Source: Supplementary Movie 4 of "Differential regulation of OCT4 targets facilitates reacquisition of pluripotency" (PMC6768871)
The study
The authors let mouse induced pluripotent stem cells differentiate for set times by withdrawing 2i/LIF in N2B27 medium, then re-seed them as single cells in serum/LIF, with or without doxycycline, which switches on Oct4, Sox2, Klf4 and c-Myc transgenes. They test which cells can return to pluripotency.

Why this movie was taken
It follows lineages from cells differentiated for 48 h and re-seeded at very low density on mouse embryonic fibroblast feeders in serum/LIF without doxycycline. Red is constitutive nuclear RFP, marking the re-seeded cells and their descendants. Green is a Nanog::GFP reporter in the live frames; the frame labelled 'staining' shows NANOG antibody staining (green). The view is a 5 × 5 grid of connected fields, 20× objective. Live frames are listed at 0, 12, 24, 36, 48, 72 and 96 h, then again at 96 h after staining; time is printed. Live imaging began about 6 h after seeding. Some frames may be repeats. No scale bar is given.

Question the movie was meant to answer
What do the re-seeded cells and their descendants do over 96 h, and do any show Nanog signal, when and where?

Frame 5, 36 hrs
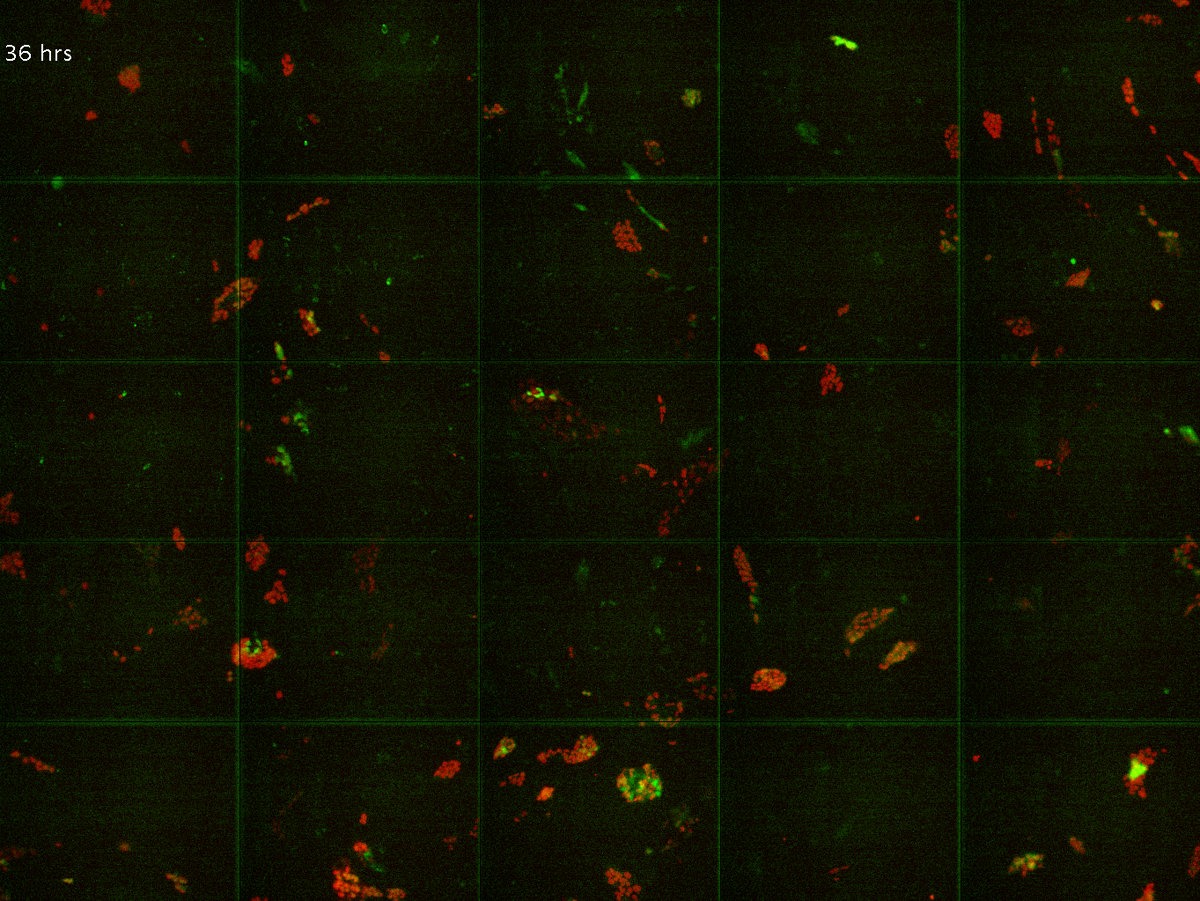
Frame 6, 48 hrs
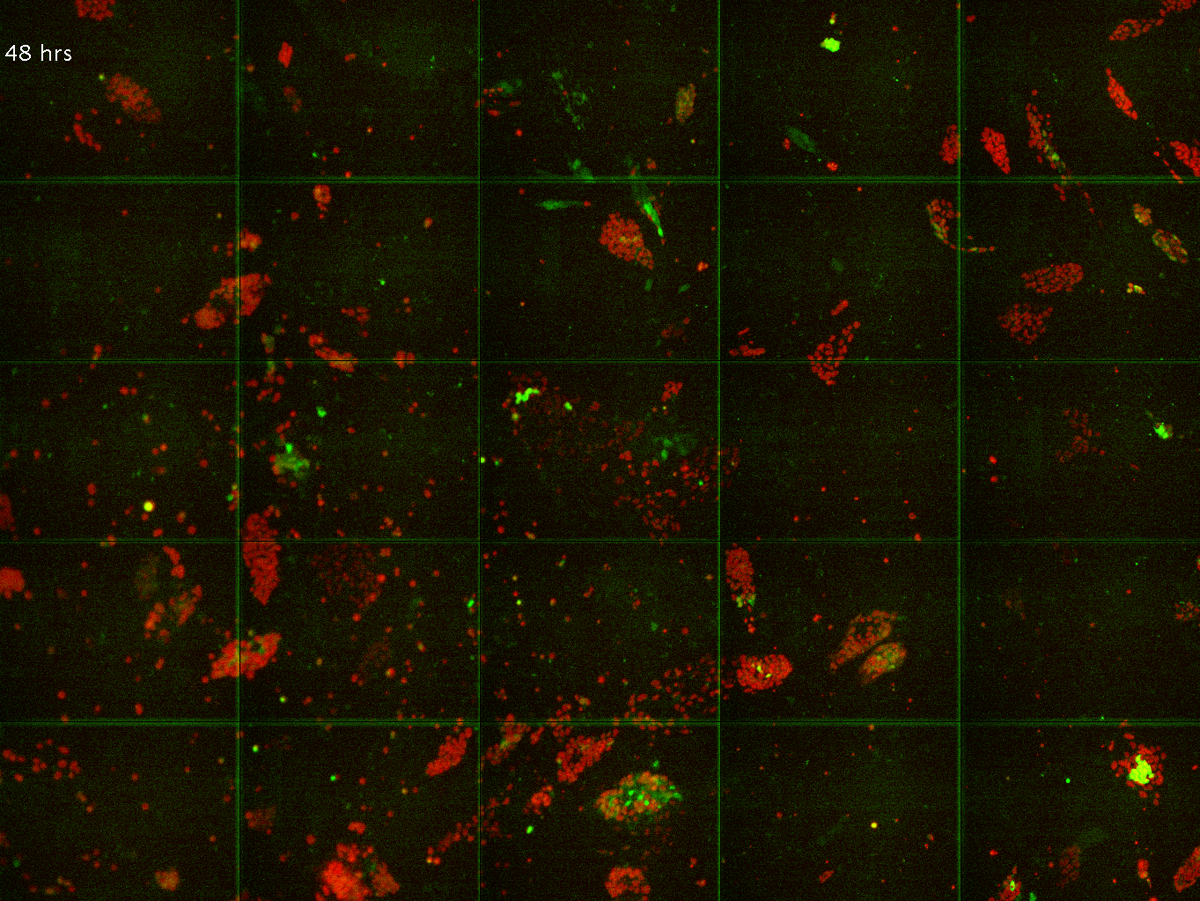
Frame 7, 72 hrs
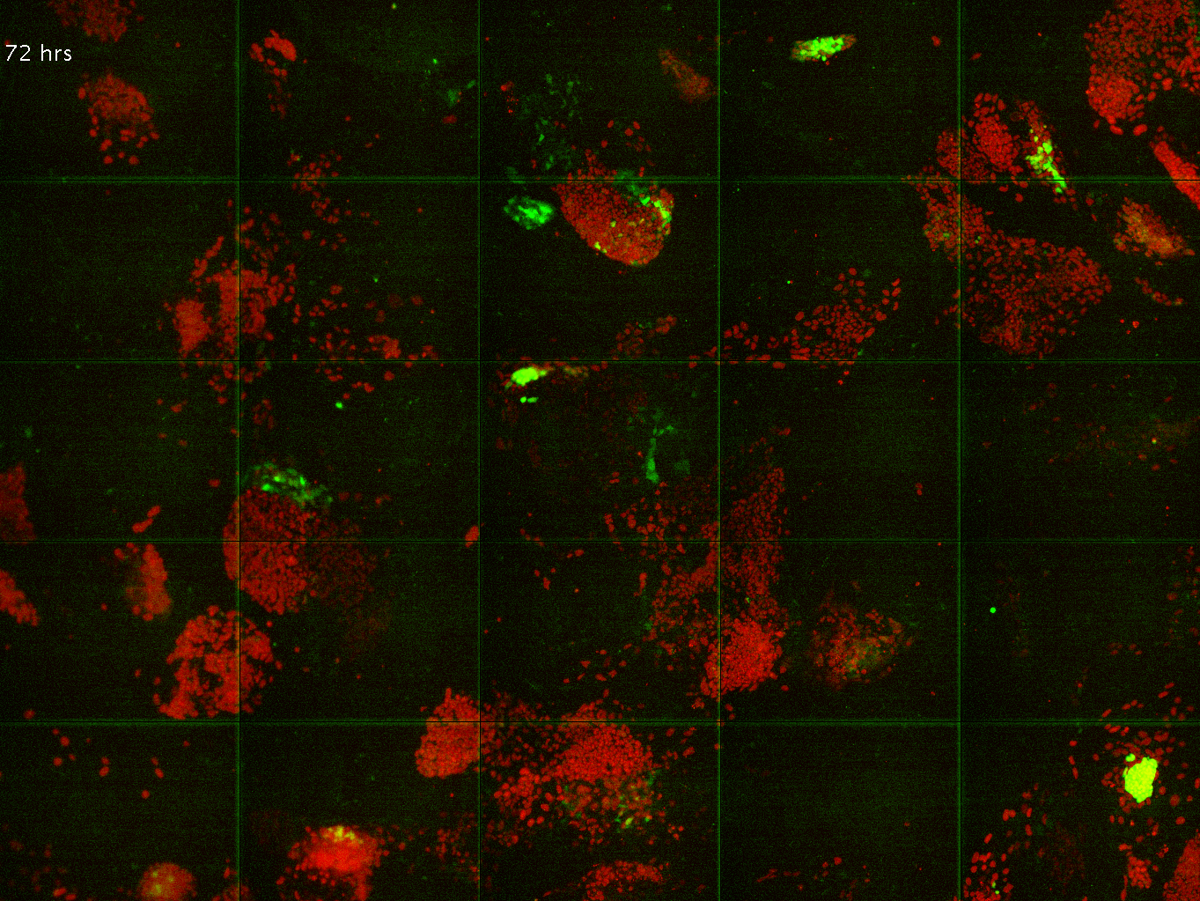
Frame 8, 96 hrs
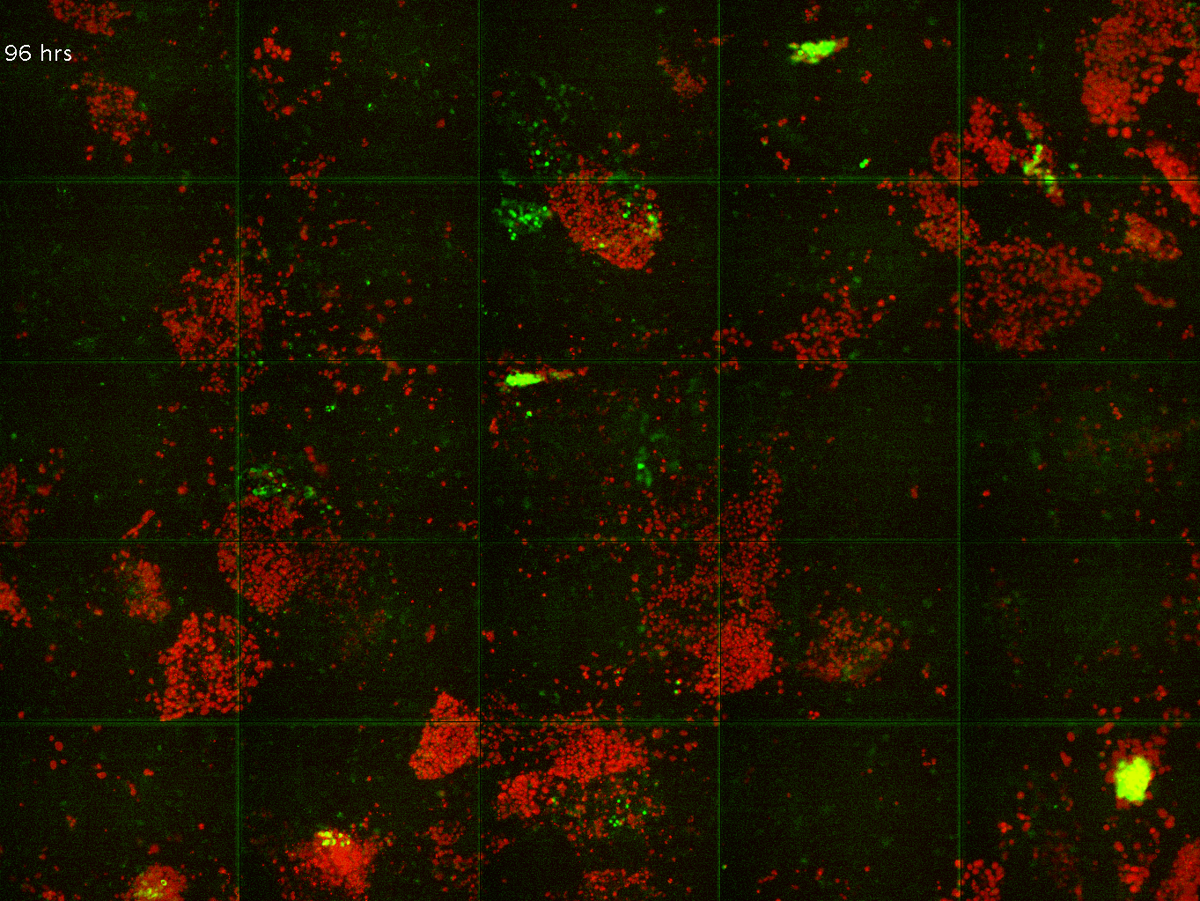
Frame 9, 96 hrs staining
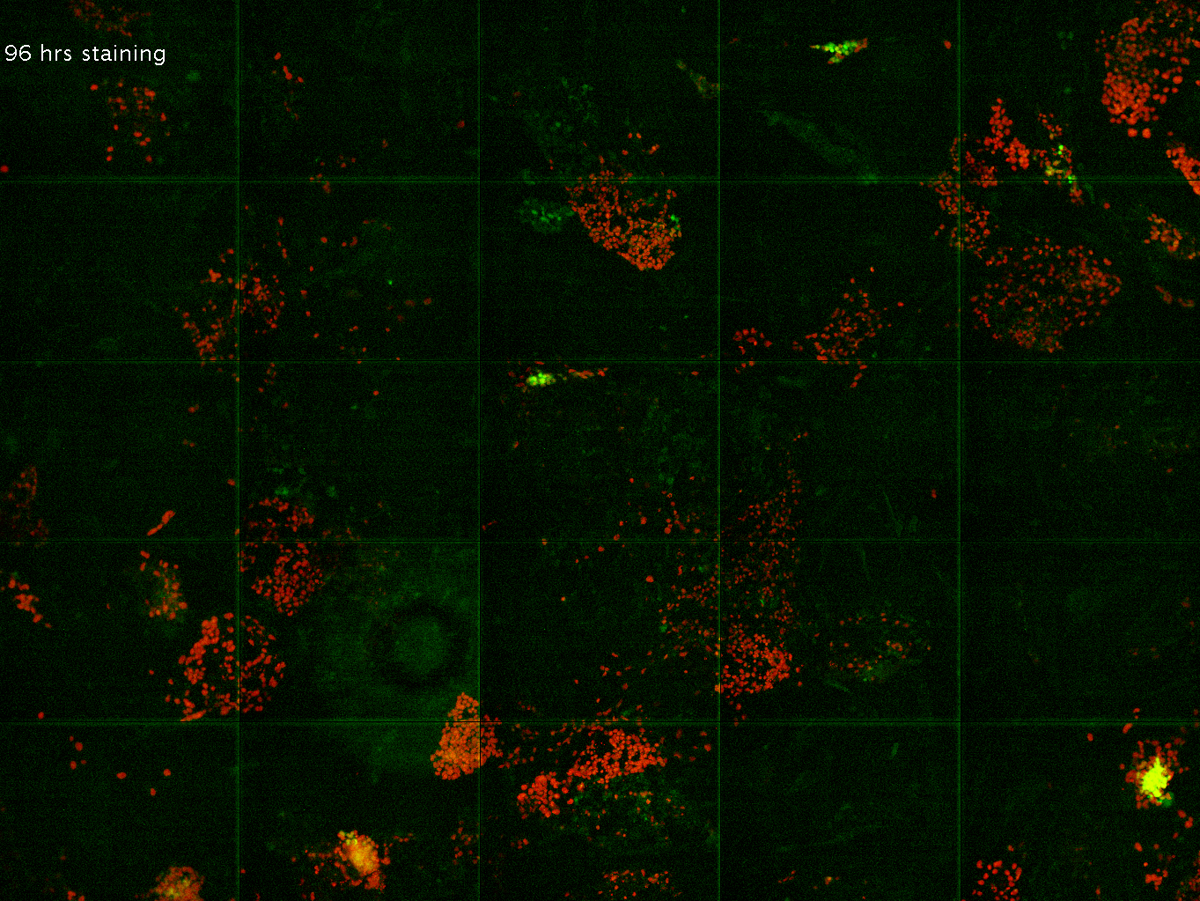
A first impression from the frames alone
One lineage keeps a lasting one-ended Nanog polarity: a compact GFP-high tip and a dispersed GFP-low tail. Seen: at 36 h the central clone has GFP-bright cells at one end and dim, scattered RFP-only nuclei spreading from the other. At 72 and 96 h the bright end is a compact elongated patch with a thin RFP-positive tail on the same side, and after staining the NANOG signal is still in the tip. Inference: the high cells do not mix through the clone as the cells of the mosaic colony did. Either cohesive Nanog-high cells stay put while Nanog-low progeny migrate away, or a local feeder or neighbour supports one end. The notes describe the bright patch but not its polarity. A chance meeting of two lineages is the main alternative.

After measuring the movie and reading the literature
One-ended Nanog colony formed from two merged groups
A stem-cell colony that looked like one family with a Nanog-bright head and a Nanog-dark tail was two separate cell groups 12 h into imaging that joined by 24 h, so its one-endedness cannot be read as the behaviour of a single lineage, and which group made the bright head is not known.

What cannot be tested comes first: with 6-12 h gaps early and 24 h gaps late, no cell can be followed from the bright end to the tail, so neither the reader's mechanism nor mine is proved.

The shape is real. At 36 and 48 h the central colony has GFP-bright nuclei at its upper left and looser RFP-only nuclei to the lower right, a significant bias within 60 px. By 72 h there is a compact bright patch that remains to 96 h.

The frames the reader was not shown undo 'one lineage'. At 12 h the colony is two groups of about 5 and 7 nuclei, with no bridge up to 24 px; by 24 h they are continuous. This is one colony, 1 of 1. It matches the alternative the reader named, a meeting of two lineages, although a shared founder before 12 h is not excluded.

Whether the bright end belongs to the upper-left group is open. Three of four GFP-high nuclei at 36 h map into that side. Against this, my first argument, that this group was greener before contact, holds by pixel but not by nucleus (p 0.37-0.91). And the one strongly green nucleus before 36 h was in or beside the other group.

'Lasting polarity' is mixed. Within 60 px the bias is not significant at 72-96 h at the main threshold but is at the lowest; within 90 px a south-east bias persists, where neighbours also lie. The late strand runs east and carries some green, and GFP-high cells appear off the patch.

The asymmetry is not unusual: at 36 h 5 of 9 other patches, and at 48 h 7 of 20, are at least as lopsided. In Movie 3, 25 of 50 patches at 96 h are significantly lopsided, and the one followed became so when red neighbours arrived. Merging is not a general explanation: among ten 36 h patches here it was clear in one and suggestive in two.

The source paper reports mixed colonies (Fig. 2c,d) and occasional merging (peer review), and fixes colony identity at 48 h, after this merge. Single Nanog-high or -low cells are also known to rebuild both states (PMC2700273). The stained frame cannot prove NANOG protein apart from GFP. Seen: a merged colony with a bright end. Untested: descent, migration, adhesion and feeder support. It is a small caution about calling lineages at 48 h, not a new behaviour.

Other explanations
Not mutually exclusive.
1) One lineage, cohesive high cells stay and low progeny leave: about 0.1 for the whole colony. For: in the lower-right colony of this movie (1 colony) a bright core has RFP-only cells all round. Against: two groups at 12 h; no cell was seen leaving the tip; and that lower-right colony also begins as a green cell near red cells.
2) Ordinary mixed reporter expression inside one or both groups, with a patch off-centre by chance: about 0.35. For: 5 of 9 other patches at 36 h and 7 of 20 at 48 h in this movie are at least as lopsided.
3) Local feeder support: about 0.05; feeders are unlabelled, untested.
4) Imaging artefact: unlikely for the live GFP patch, which is far greener than other RFP pixels (median G/R 0.01-0.03). Persistence of NANOG protein is untested: antibody and reporter share green.

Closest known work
Nearest: PMC6768871 (source, opened): reports GFP-mixed colonies and occasional merging. Left as new: only that this one colony was two groups at 12 h, before the 48 h identity call.
PMC2700273 (opened, passages): single sorted Nanog-GFP high or low ES cells mostly rebuild both states, so a mixed colony from one founder is expected; colonies scored by FACS, no geometry in the passages read.
PMC11385471 (opened, passages): single-cell NANOG tracking with a persistent NANOG-negative population in pluripotent media; no one-ended colonies in the passages read.
PMC6213284 (opened, search words gave no match): abstract links Nanog-low cells in LIF/serum to start of differentiation.
PMC3798188: listed by search, not opened.

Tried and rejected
Upper-left group greener before contact: positive by pixel, not significant per nucleus; withdrawn. My earlier '~10 nuclei' in the lower-right group: detection gives 6-7 (5); withdrawn. Exceptional polarity: rejected. Loss of polarity: depends on radius and threshold, so left open. Merging as a general cause: tracing back the ten 36 h patches by eye, separate groups that later join are clear in 1 (the central one), suggestive in 2 (588,750 and 1136,769), and not evident in 7, some poorly centred; so merging does not explain lopsided patches in general. Staining as independent proof: not possible, same colour. Nucleus-by-nucleus tracking: not possible at 12 h gaps.

